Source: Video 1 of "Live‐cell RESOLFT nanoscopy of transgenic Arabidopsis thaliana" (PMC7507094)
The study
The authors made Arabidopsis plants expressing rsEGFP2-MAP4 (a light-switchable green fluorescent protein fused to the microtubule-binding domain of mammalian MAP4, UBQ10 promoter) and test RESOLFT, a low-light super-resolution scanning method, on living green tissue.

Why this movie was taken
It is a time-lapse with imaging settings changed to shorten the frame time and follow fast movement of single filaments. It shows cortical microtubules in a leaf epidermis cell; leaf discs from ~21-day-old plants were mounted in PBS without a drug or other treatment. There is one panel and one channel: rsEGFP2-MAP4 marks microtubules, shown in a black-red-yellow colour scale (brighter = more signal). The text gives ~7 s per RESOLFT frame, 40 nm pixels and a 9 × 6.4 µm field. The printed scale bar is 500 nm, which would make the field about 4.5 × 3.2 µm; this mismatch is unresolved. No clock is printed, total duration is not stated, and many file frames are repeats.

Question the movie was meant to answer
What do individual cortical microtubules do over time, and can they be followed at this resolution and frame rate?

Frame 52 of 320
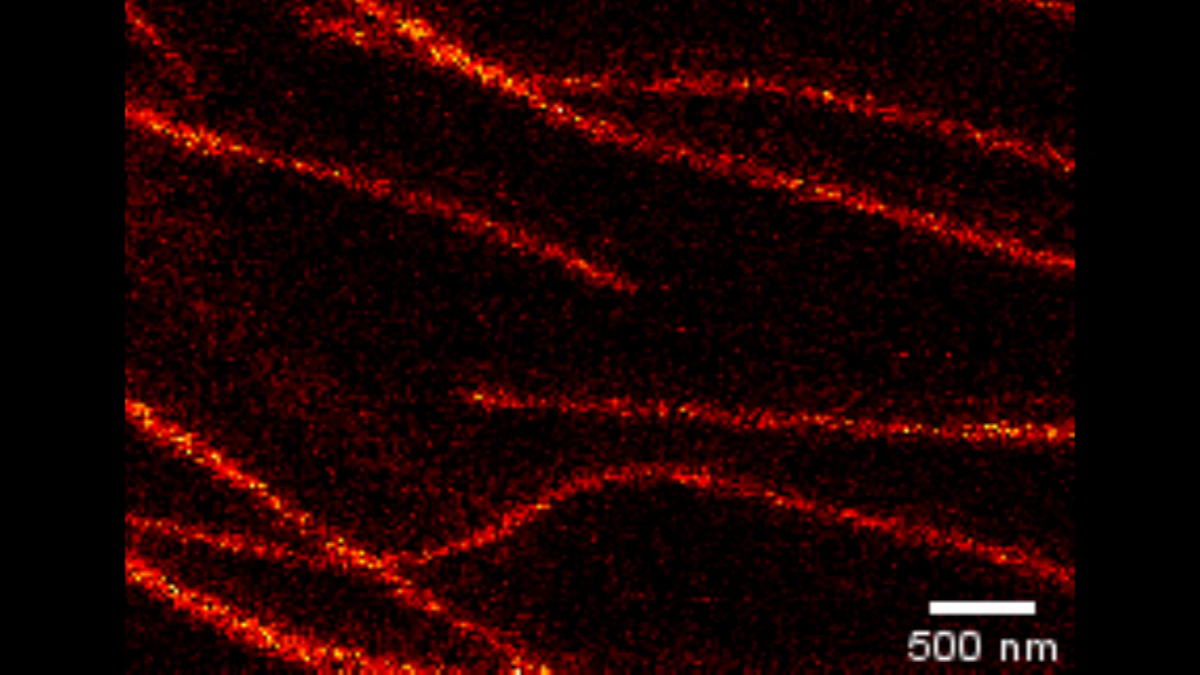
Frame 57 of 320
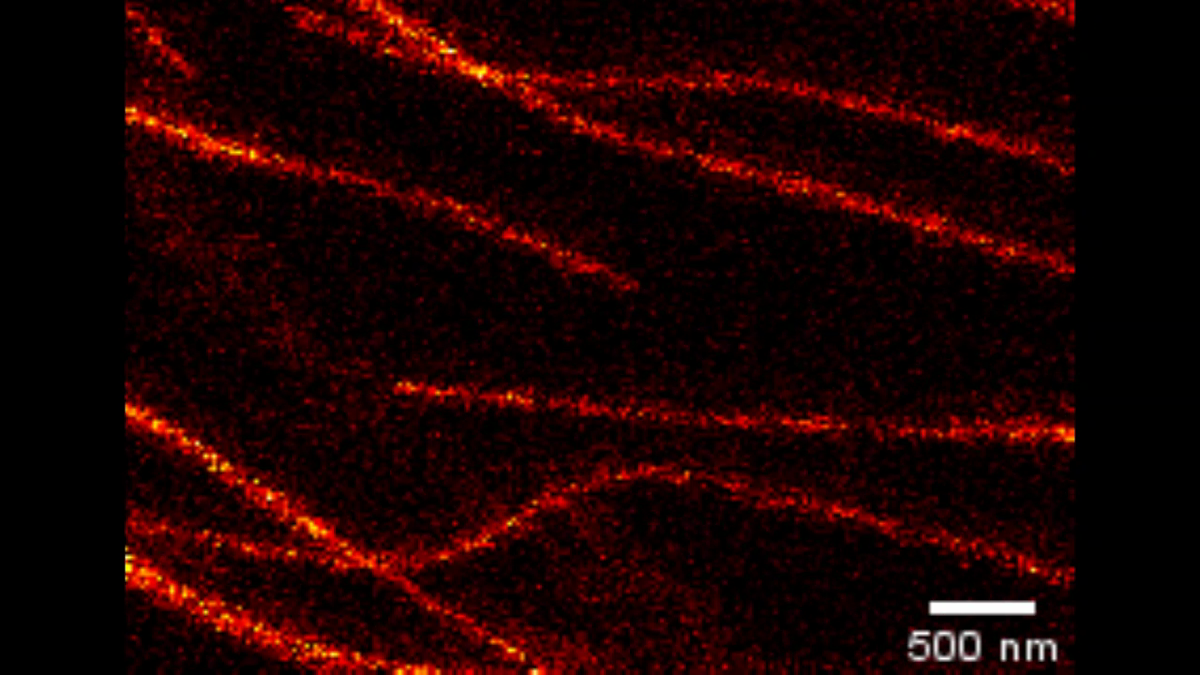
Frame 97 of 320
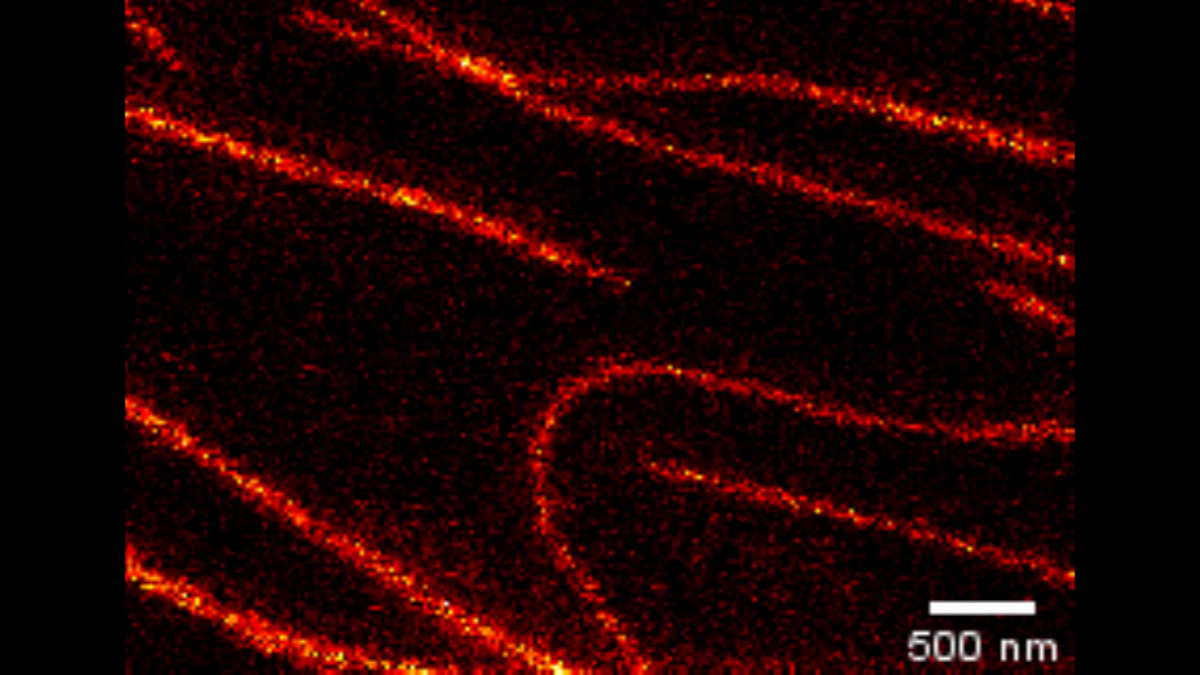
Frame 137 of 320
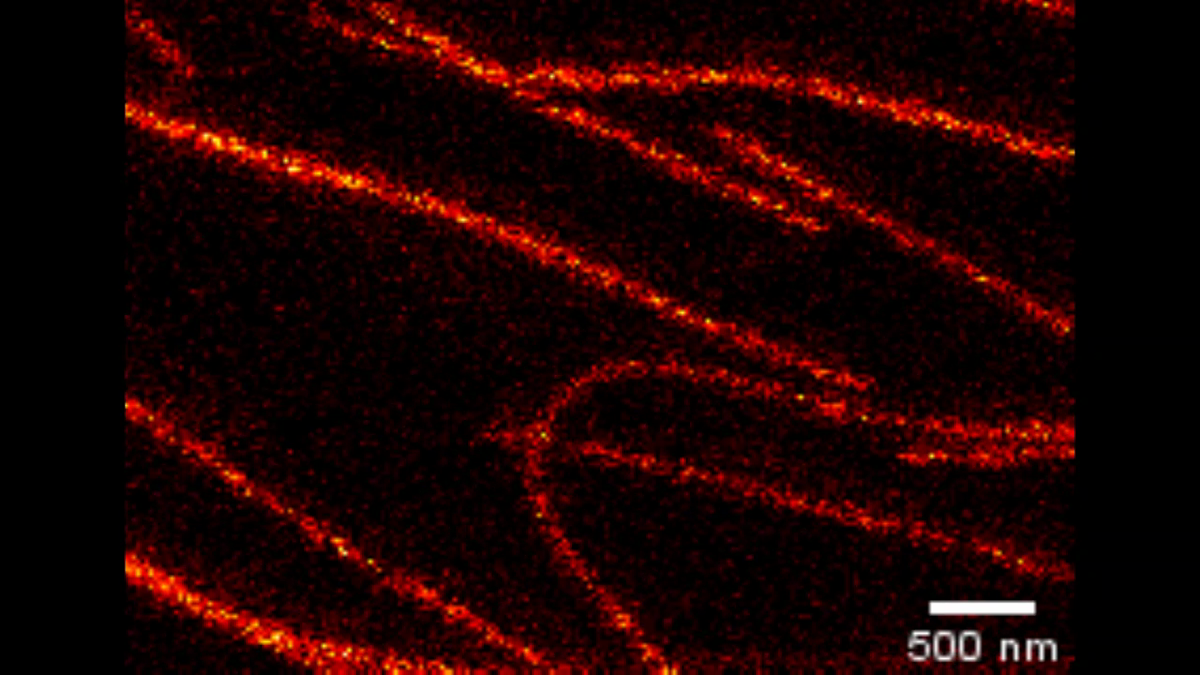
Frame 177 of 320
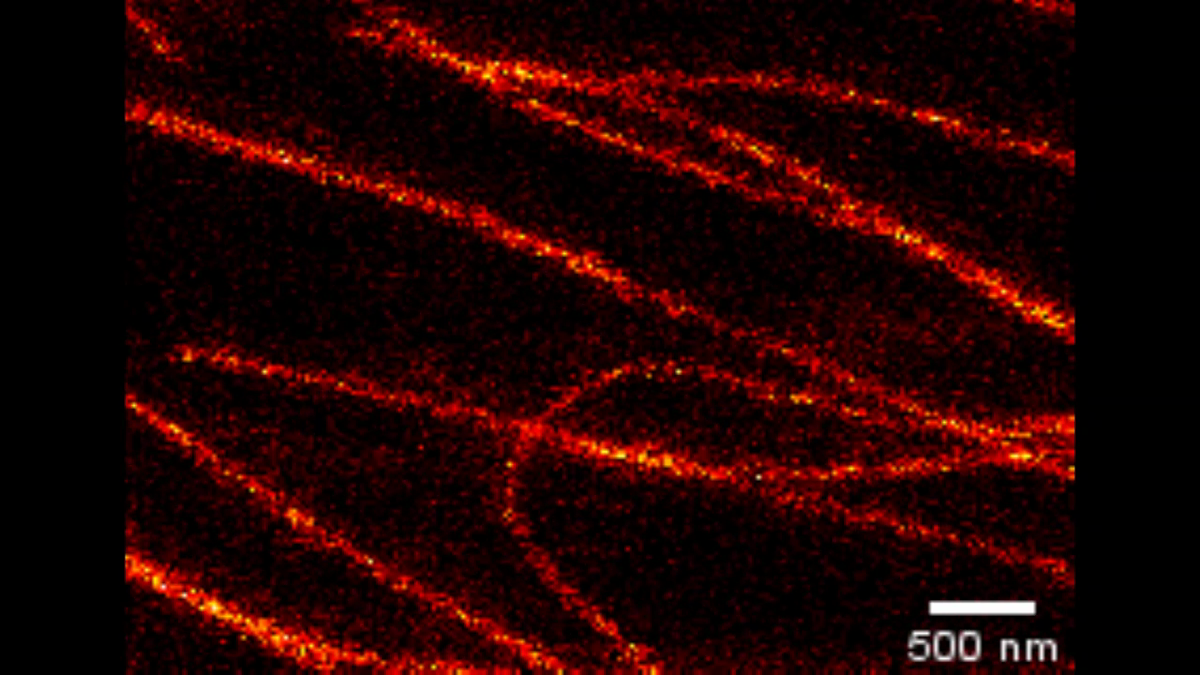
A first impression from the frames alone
Shrinkage outpaces growth by more than ordinary dynamic instability predicts, whichever scale is right. Growing ends usually gain about 0.3 µm per scan by the printed bar (peak about 0.45). The lower filament loses at least 2.6 µm in one scan, and the curved strand loses half its signal over about 2.7 µm in one scan. That loss/growth ratio of roughly 6 to 9 does not depend on the disputed scale bar or the assumed 7 s. The Arabidopsis rates cited in my notes (18.7 and 7.4 µm/min) give about 2.5. I had compared shrinkage alone, by the bar, and called it ordinary; growth alone fits the doubled scale better, so the two rates do not agree on one scale. Possible explanations are several cuts with loss from several ends, unusually fast depolymerisation, growth slowed by rsEGFP2-MAP4 or the mounted leaf disc, or unequal gaps between scans.

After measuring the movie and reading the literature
Microtubules shrink much faster than they grow
In three movies of this plant line, most of the shrinking microtubule ends that could be followed lost at least five times more length per image than growing ends gained, and two still larger losses in the first movie remain unexplained because no shrinking end was seen.

What could not be tested comes first: there is no movie without MAP4, no katanin mutant, no faster imaging and no raw time stamps, so the cause of the asymmetry is open.

What is seen. Movie S1 contains 40 scans, each repeated eight times. Growing ends usually gain 13.5-17.5 native pixels per scan. Between scans 12 and 13 the lower filament disappears over about 127 pixels. Between scans 22 and 23 the arch falls from two-filament to one-filament brightness over at least 125 pixels. Both ratios are at least about 8.5 on any scale. Other ends advance about normally in both intervals, so a long pause is unlikely.

These two losses are poor measures of shrinkage rate because no retreating end was seen. Among 8 ends that were seen retreating, chosen by eye across three movies, 6 have ratios of about 5 or more. S1 contributes 1 of 3: the upper diagonal retreats 79 pixels and then regrows. The curved tip (ratio about 2) and the lower stump (about 1) speak against a uniform effect. S2 contributes 3 of 3, including an end caught in successive frames at about 20 and 16 um/min. S3 contributes 2 of 2.

Scale. The grid, text and Table S1 agree on 40 nm and 6.84 s, and matched single-filament widths favour it. The bar, a cruder width fit and the similarity of bar-scaled S1 growth to S2 and S3 speak against it. I favour 40 nm without calling it proven.

Explanation. In S2 and S3, retreats located at both ends of the interval give 16-22 um/min, close to the published 18.7, while growth is about 2-3.4 against 7.4. There the high ratio comes mainly from slow growth. S1 is less clear: at 40 nm its growth is about 5 and its fast end 28 um/min. The published values are from a tubulin reporter in cotyledons, so label, organ, mounting and temperature cannot be separated.

Only the two S1 losses exceed every followed end, needing at least 44 um/min from one end. Severing at crossovers followed by loss is known, and crossovers lie on the lost lower stretch; alternatively a released piece swung out of view, as this filament had already swung sideways. Neither was imaged.

The source passages and figures opened report no rates. This is a real asymmetry of a known kind, repeated in both other movies, with its cause untested.

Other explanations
1. Severing at crossovers with loss from several ends, for (a) and perhaps (b): about 50% for (a). For: crossovers on the lost stretch; the stump has a free end that later regrows. Against: no gap is resolved before the loss, and the stump's next step is only 14 px.
2. Release: a cut or weakly held piece swings away or leaves focus, about 25% for (a). For: this filament and the curved one move sideways between single scans. Against: no displaced piece is seen in scan 13.
3. Truly unusual depolymerisation speed, about 10%. For: the S1 end at 28 um/min at 40 nm. Against: S2/S3 ends 16-22 um/min; other S1 ends slower.
4. Longer pause before those scans, <5%: other ends advance about normally in both intervals.
5. Scale error: cannot change the ratio, but changes comparison of S1 with published rates.
6. Focus or bleaching, <3%: neighbours on the same rows stay bright and the remaining arch filament returns to its single level.

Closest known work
Nearest: PMC5443160 (opened at passages): GFP-TUA6 cotyledon epidermis, growth 7.41, shrinkage 18.7, minus-end shrinkage 1.39 um/min; severing at crossovers. Same: shrinkage faster than growth, and its shrinkage is close to S2/S3. Differs: ratio 2.5, tubulin reporter, other organ.
What is left as new: only the higher ratio (about 5-10 in 6 of 8 followed ends) in rsEGFP2-MAP4 leaf cells, cause unknown.
PMC4715342 (opened at passages): encounter catastrophe; cites frequent depolymerisation after katanin severing at crossovers; links weak attachment to bending and detachment.
PMC7061858 (opened at passages): GFP-MAP4 and GFP-TUA6 epidermis; markers give partly different results; no rates retrieved.
PMC6124560: title and opening only; STED of Arabidopsis microtubules.

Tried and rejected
Long pause before the two scans, focus loss, bleaching: rejected. Bar scale: disfavoured but not excluded. Automatic ridge-sampled widths picked thick or bundled ridges and were not used; they gave S1 225, S2 164, S3 195 nm, i.e. S1 widest at 40 nm, which does not settle the scale. The first hand-picked fit disagreed for S2. Automatic front fits failed at crossings (S1 'C', S1 'G', S2 'diag' frame 26), so images or kymographs were used. Ends were chosen by eye, so the 6 of 8 is not a population estimate. Rates in papers outside PMC were not checked.

